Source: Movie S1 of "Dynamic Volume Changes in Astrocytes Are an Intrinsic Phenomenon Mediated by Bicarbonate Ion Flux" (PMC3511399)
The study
The authors use two-photon imaging of living hippocampal slices from 17-22-day-old male Sprague Dawley rats to measure the area of astrocytes (cell bodies and first processes) over time, as a stand-in for cell volume, while they change the bathing solution (ACSF).

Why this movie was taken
It follows one field in the CA1 stratum radiatum while extracellular potassium is changed. Astrocytes are labelled with the dye SR101, shown in green (a display colour; the dye's emission was collected in the red). Each image is a maximum projection of a z-stack (1 µm steps), taken every 10 min for 100 min. At time zero the perfusion was switched from 2.5 to 5.5 mM potassium; after the 40-min time point it was switched back to 2.5 mM. The solution and time are printed on the frames. Single panel, no scale bar visible; images were acquired at 0.29 µm per pixel, but the movie may have been rescaled. The file has 14 frames, about 11 distinct, so some are repeats.

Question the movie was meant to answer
Does the size of astrocytes depend on a modest change in extracellular potassium, and if so, how and over what time?

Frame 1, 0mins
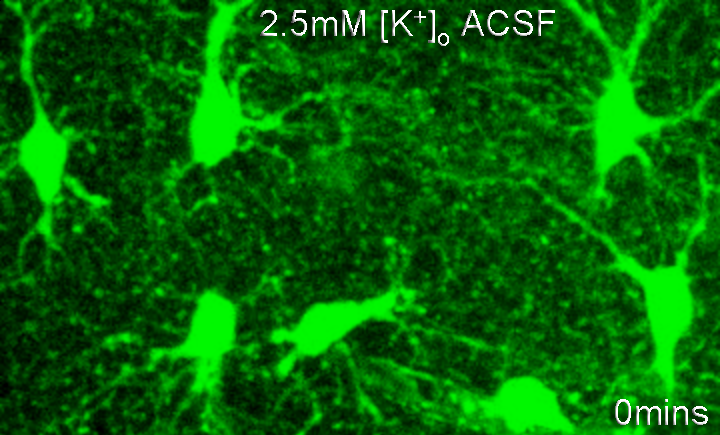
These are protoplasmic astrocytes of CA1 stratum radiatum, resting in 2.5 mM potassium just before the switch. Seven SR101-filled cell bodies lie in the field, each with its own spacing, and they send out thick first processes that branch into a fine, speckled mesh. Much of the darker space between is presumably unlabelled pyramidal-cell dendrites, axons and synapses, which these astrocytes serve.

Astrocytes are known to have a very high resting potassium conductance, largely through Kir4.1, so their membrane potential follows the potassium gradient. They clear potassium released by active neurons using Kir channels, the Na⁺/K⁺-ATPase and, debatably, NKCC1, and spread it through gap junctions. Net gain of potassium with an anion such as chloride or bicarbonate draws in water, partly through AQP4. Raising potassium to 5.5 mM should depolarise them by roughly 20 mV; the test is whether that modest, sustained load makes them swell, and whether any swelling persists or reverses on return to 2.5 mM.

At this baseline the somata are compact, with tapering, continuous processes and no obvious beading or ballooning, which suggests healthy cells. The somata are saturated, so their outlines, rather than their brightness, will have to report volume. One frame cannot yet show whether that size is stable.

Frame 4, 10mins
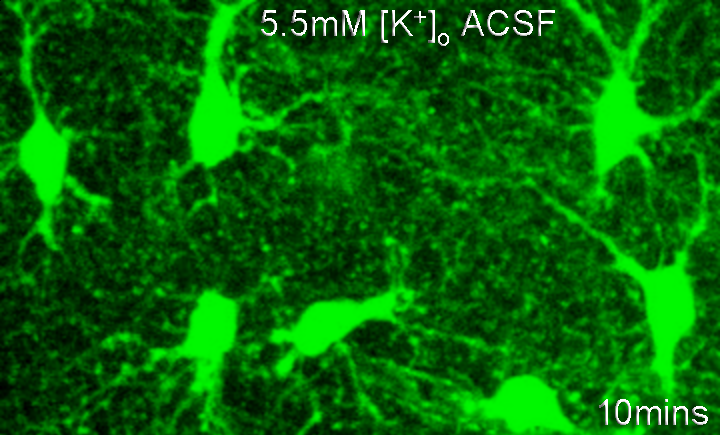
All seven astrocytes have swollen within 10 minutes of the switch to 5.5 mM potassium. Each soma covers about 4-8% more area than at baseline, and its outline has moved outward around most of its edge rather than on one side, so drift does not explain it. Each gain is small, but seven separate cells growing together is strong evidence. Somata are saturated, so a rise in dye signal could also push their edges out; the fine mesh between cells brightens only by about 3%, which alone would account for no more than part of the gain.

The cells are probably gaining potassium with chloride or bicarbonate, and water is following. That would be modest net loading, limited by anion entry and volume regulation, rather than the gross oedema of injury. In other hippocampal slices, 10.5 mM potassium swells astrocytes within a minute while pyramidal cells keep their volume (PMC9352931), so a response this early is expected.

The main processes keep their arrangement without beading, so the cells still look healthy. The next time points must show whether the expansion continues.

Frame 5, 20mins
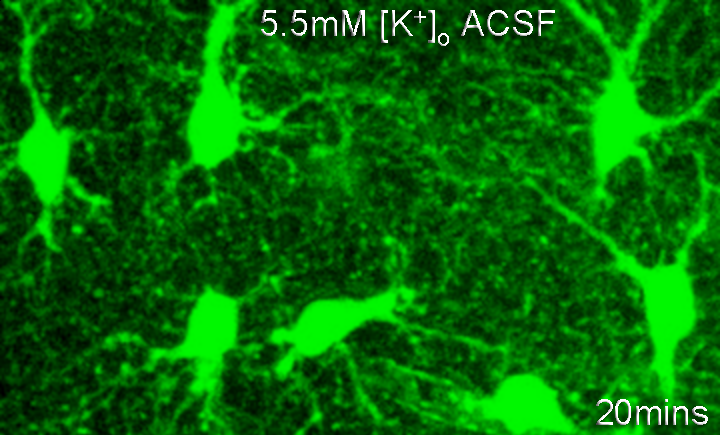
The astrocytes are still swelling after 20 minutes in 5.5 mM potassium, and this second interval adds about as much as the first. All seven somata are larger again, bringing their area to roughly 10-12% above baseline, and the thick first processes of the elongated and upper-left-centre cells widen too. The cell bodies and their main trunks therefore take on water together.

No soma has shrunk back, so there is no visible volume recovery while potassium stays raised. Depolarisation should follow the bath within minutes, so continuing growth fits gradual net uptake of potassium and anions with water, probably opposed by efflux; slow arrival of the new solution deep in the slice could also stretch it out. These images cannot identify the transporter.

A shared dye change is now a weaker explanation, because the mesh between the cells has brightened only by about 5% and its detail is about as sharp as before. The main processes remain unbeaded, arguing against injury.

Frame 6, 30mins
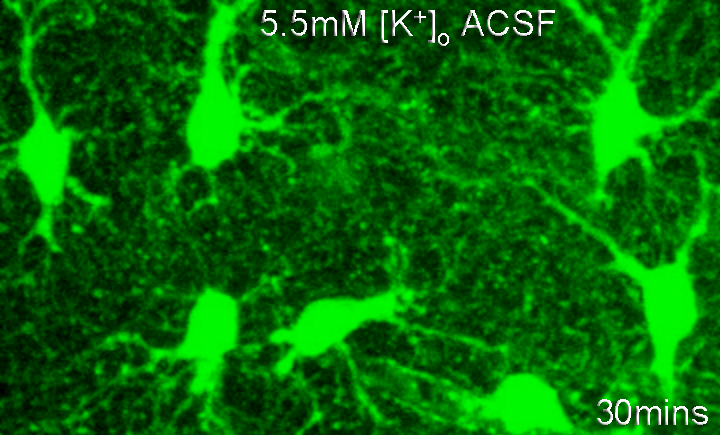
The astrocytes go on swelling at 30 minutes in 5.5 mM potassium, but more slowly. All seven somata expand again, including the leftmost and elongated cells, and together they now cover about 14-16% more area than at baseline. This interval adds roughly 3-4%, against 5-6% in each of the first two, so the cells are approaching a new steady volume without having reached it.

Slowing would be expected as potassium and anion entry comes into balance with efflux at the new membrane potential. No soma shrinks, so volume regulation is not visibly restoring the starting size while potassium stays high; it could still be limiting how far the cells swell.

Between the somata, the fine mesh shifts in pattern, with some strands fading and others sharpening. Thin astrocyte processes can move on this timescale, but a slight focal change is at least as likely, so this says little about volume.

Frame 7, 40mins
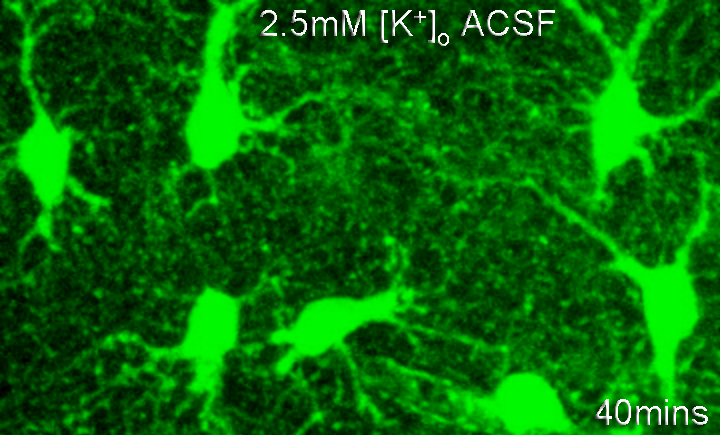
The astrocytes reach their largest size so far at 40 minutes, with the swelling nearly levelled off. All seven somata gain about another 1-3%, bringing their area to roughly 15-18% above baseline, and the thick process of the elongated cell is about a fifth wider than at the start. Although the label now reads 2.5 mM, the return followed this time point, so this is the end of the 5.5 mM exposure rather than a test of recovery.

The successive gains have shrunk with each interval after 20 minutes, as they would if potassium and anion uptake were coming into balance with efflux. The cells have not regulated their volume back down over 40 minutes, so any reversal will probably need the load to be removed. On washout, potassium should leave through Kir channels with anions and water following.

The mesh dims slightly in this interval while the somata still expand, so a general brightening cannot account for the swelling.

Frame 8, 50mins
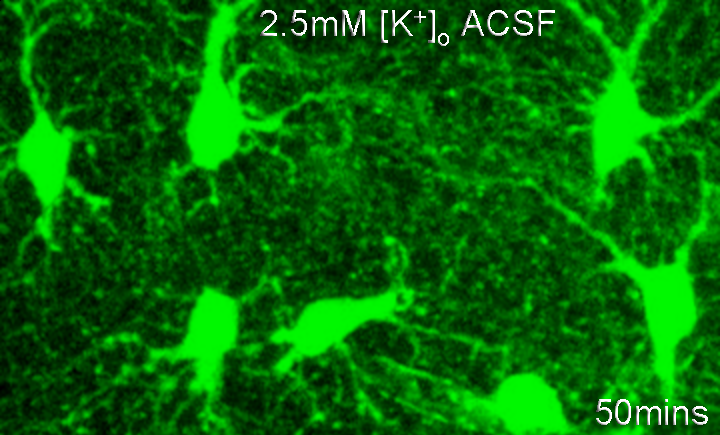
The astrocytes have begun shrinking within 10 minutes of the return to 2.5 mM potassium. All seven somata turn from growing to drawing in, the elongated and upper-right cells most clearly and the lower-right and upper-left-centre cells least. The loss is small: area falls from about 15-18% to 13-15% above baseline, so only about a sixth of the swelling has gone and the cells are still plainly enlarged.

With lower external potassium, the astrocytes should repolarise. Potassium probably leaves through Kir channels, with anions and water following; the images cannot show the route. The slow start may partly reflect time for the high-potassium solution to clear from the bath and slice. Shrinkage on washout would mean the swelling was a response to the potassium gradient rather than damage, and it argues against steady dye accumulation as the cause of the earlier widening.

Fine strands around the somata sharpen while others fade, so a small focal shift is possible, but the common change in separate cells favours real volume loss. Continued shrinkage toward the starting outlines would settle this.

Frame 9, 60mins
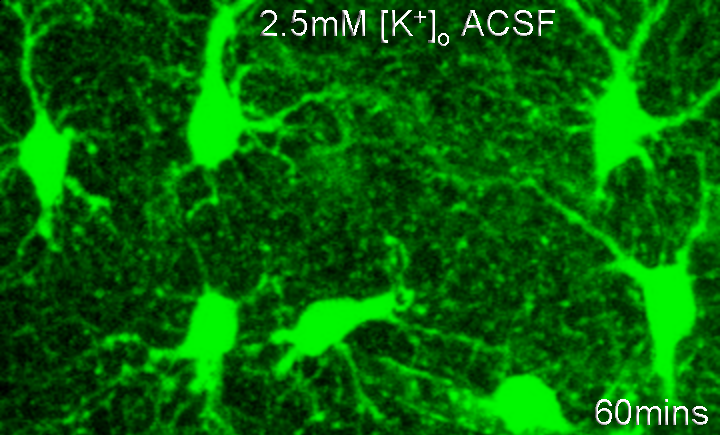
The astrocytes are shrinking faster 20 minutes into the return to 2.5 mM potassium. Six of the seven somata lose about 4-7% of their baseline area in this interval, the lower-right cell most and the upper-left-centre, leftmost, lower-left, bottom and elongated cells clearly too, while the upper-right cell hardly changes. Together they are now about 8-10% above baseline, so a little under half of the swelling has been reversed.

Repolarisation should have been largely complete soon after the bath exchanged, so this loss probably reflects the slower net exit of potassium and anions, with water following; the route remains unknown. Acceleration after the small first step would fit a lag while potassium clears from the slice.

A faint strand appears above the lower-left cell, which suggests a slight focal change, but that cannot explain six somata drawing in together. The main processes stay intact and unbeaded, so the shrinkage looks like volume recovery rather than deterioration.

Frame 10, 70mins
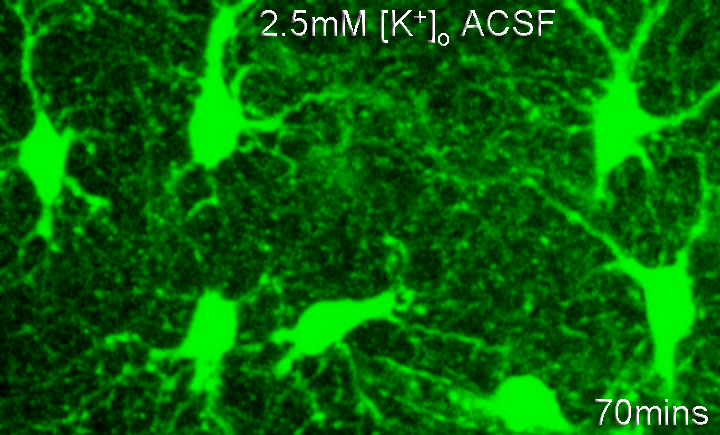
The astrocytes are still shrinking steadily 30 minutes after the return to 2.5 mM potassium, at nearly the same pace as in the previous interval. All seven somata draw in, now including the upper-right cell, which had lagged, and their area falls to about 5-6% above baseline. Roughly two-thirds of the swelling has been reversed. The bottom cell is nearly back to its starting size, whereas the upper-right cell remains the most enlarged.

This continued loss suggests that the cells still hold excess potassium and anions and that efflux still exceeds uptake, with water leaving as they do. Repolarisation alone should not take this long, so the pace is probably set by net ion exit or by clearance of potassium from the slice.

The faint strand above the lower-left cell has partly faded again, which fits a small focal shift better than growth and retraction. The main processes stay intact and unbeaded.

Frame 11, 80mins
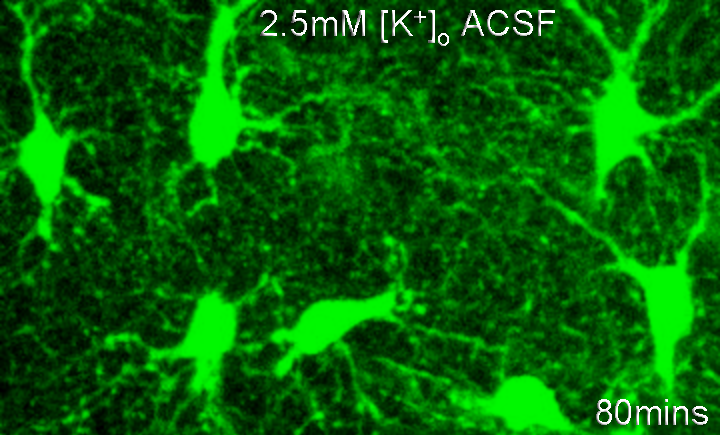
The astrocytes have almost regained their starting size 40 minutes after the return to 2.5 mM potassium, and the shrinkage is now slowing. Area falls by another 3% or so, to about 2-3% above baseline, with the upper-left-centre, leftmost, lower-right and bottom cells drawing in clearly and the upper-right cell only slightly. The bottom cell is at its starting size, while the upper-right cell still looks several percent enlarged.

The recovery has now lasted as long as the exposure and has undone about five-sixths or more of the swelling. Slowing would be expected as the excess potassium and anions run down and efflux returns to balance with uptake, leaving little osmotic drive for water to leave.

Fine processes beside the upper-left-centre cell look thinner while a strand above the lower-left cell is clearer. Opposite changes in neighbouring branches fit a small focal shift better than remodelling. The thick processes remain smooth and unbeaded, so the cells still look healthy.

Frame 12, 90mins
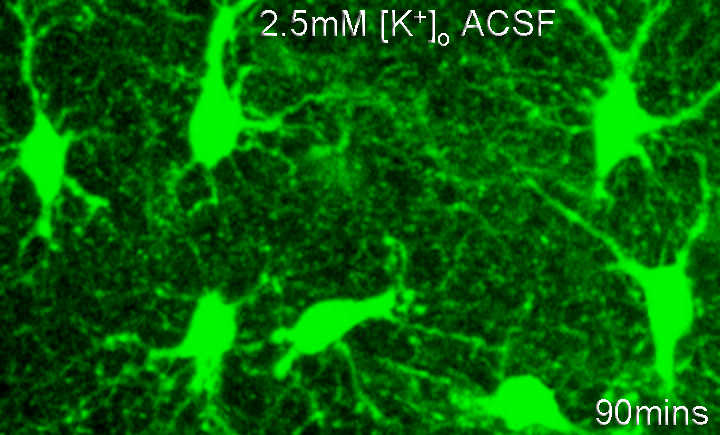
The astrocytes have settled at close to their starting size 50 minutes after the return to 2.5 mM potassium. The somata together change by less than 1% in this interval, staying about 1-2% above baseline, so this is the first washout interval without clear shrinkage. The elongated and upper-right cells may still be marginally slimmer, but those changes are within one interval's flicker. The cells stopping near where they began argues against progressive dye loss or decline as the cause of the narrowing.

Steady size at the starting volume suggests that potassium and anion fluxes are balanced again, with little net water movement, although the images cannot show those fluxes.

Among the fine processes, the strand above the lower-left cell remains separate from its soma while a curled branch to the right of the upper-left-centre cell becomes clearer. Such mixed changes probably reflect small focal shifts, though slight process movement is possible; they do not indicate a shared volume change.

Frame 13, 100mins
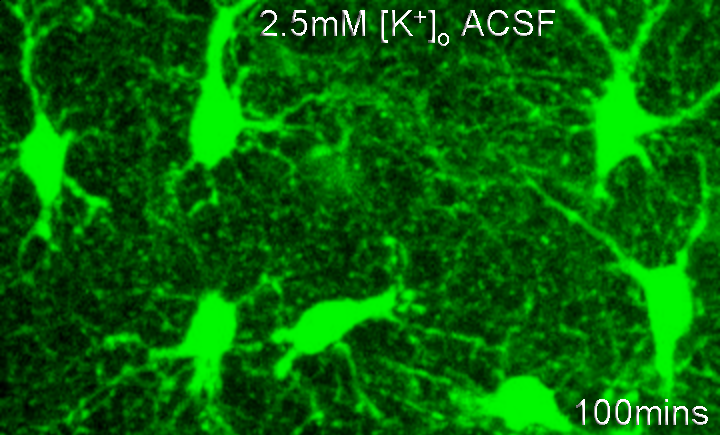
The astrocytes end the recording at a steady size close to their baseline, 60 minutes after the return to 2.5 mM potassium. Together the somata are within about 1% of their starting area. Six of the seven are within a few percent, while the upper-right cell probably stays slightly enlarged, by about 2-7%, and no cell swells again.

Over the whole movie, all seven cells swelled progressively in high potassium to about 15-18% more area at 40 minutes, showed no recovery while it lasted, then shrank over some 40 minutes of washout, fastest between 50 and 70 minutes. That sequence fits astrocyte volume following the potassium gradient, probably through reversible uptake of potassium and anions with water. The transport route remains unresolved.

The thin branch beneath the upper-left-centre soma looks more broken, most likely from a small focal shift. The thick processes remain unbeaded, with no visible sign of lasting injury.

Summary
Hippocampal astrocytes have a high potassium conductance, so raising extracellular potassium depolarises them and favours net uptake of potassium with anions; water then follows. In this movie, seven SR101-filled astrocytes start compact in 2.5 mM potassium and all swell in 5.5 mM. Their summed soma area is about 6% above baseline at 10 minutes, 10-12% at 20, 14-16% at 30 and 15-18% at 40, so growth continues through the exposure while slowing, with no visible volume recovery. The thick first processes of the clearest cells widen too.

After the return to 2.5 mM, shrinkage starts slowly (13-15% above baseline at 50 minutes), is fastest between 50 and 70 minutes (8-10% at 60, 5-6% at 70) and slows by 80 minutes (2-3%). At 90 and 100 minutes the cells are steady, within about 1-2% of their starting area. The main processes stay continuous and unbeaded, so the cells look healthy. The uptake and efflux routes are inferred; the movie shows only cell outlines.

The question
Yes: astrocyte size depends on a modest potassium change. All seven cells swell within 10 minutes, keep enlarging for 40 minutes and return almost to baseline over about 40 minutes of washout. Comparing 0 with 40 minutes shows the swelling best; comparing 40 with 80 and 100 minutes shows the reversal. Direction and reversibility are answered clearly. The size of the effect depends on where the soma edge is placed (11-19% in area), because the somata are saturated. Dye brightness is an unlikely cause: the mesh between cells brightens by only about 3-6% in high potassium and dims slightly from 30 to 40 minutes while the somata still grow; drift is negligible. One field has no constant-potassium control, and projected area is not volume. In the study's other movie, astrocytes given muscimol shrink by about 10-12% over 40 minutes, so astrocytes in these slices do not simply swell with time.

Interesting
1. Soma area only rises during 5.5 mM, with no regulatory volume decrease. In mouse cortex, fine astrocyte processes swell on a 3-to-6 mM step and then recover, while studies of somata and main processes had not seen recovery (PMC12313003). Somata and fine processes may therefore regulate volume differently. Moderate confidence. Test by measuring soma area and the process volume fraction in the same cells, with longer exposures and blockers of volume-regulated anion channels.

2. Shrinkage lags: 10 minutes of high potassium produces about a third of the final swelling, but 10 minutes of washout removes only about a sixth, and half-recovery takes about 20-23 minutes against about 15 for half-swelling. Efflux may be slower than uptake, or potassium may clear slowly from the slice. Low to moderate confidence, given the 10-minute sampling. In other slices 10.5 mM potassium swells astrocytes within a minute (PMC9352931), so slow solution exchange could also set the pace here. Test with faster imaging and a potassium-selective electrode, adding Kir4.1 or NKCC1 blockers. Tetrodotoxin with glutamate-receptor blockers would check whether neuronal activity contributes.

3. The cells swell to similar extents, but the upper-right one recovers late: it hardly shrinks from 50 to 60 minutes and ends about 2-7% enlarged, whereas the bottom cell is near baseline by 70-80 minutes. This could reflect differing Kir4.1, transporter or gap-junction coupling, or simply projection geometry. Low confidence. Test by three-dimensional volume measurement of each cell, then immunostaining of the same cells.

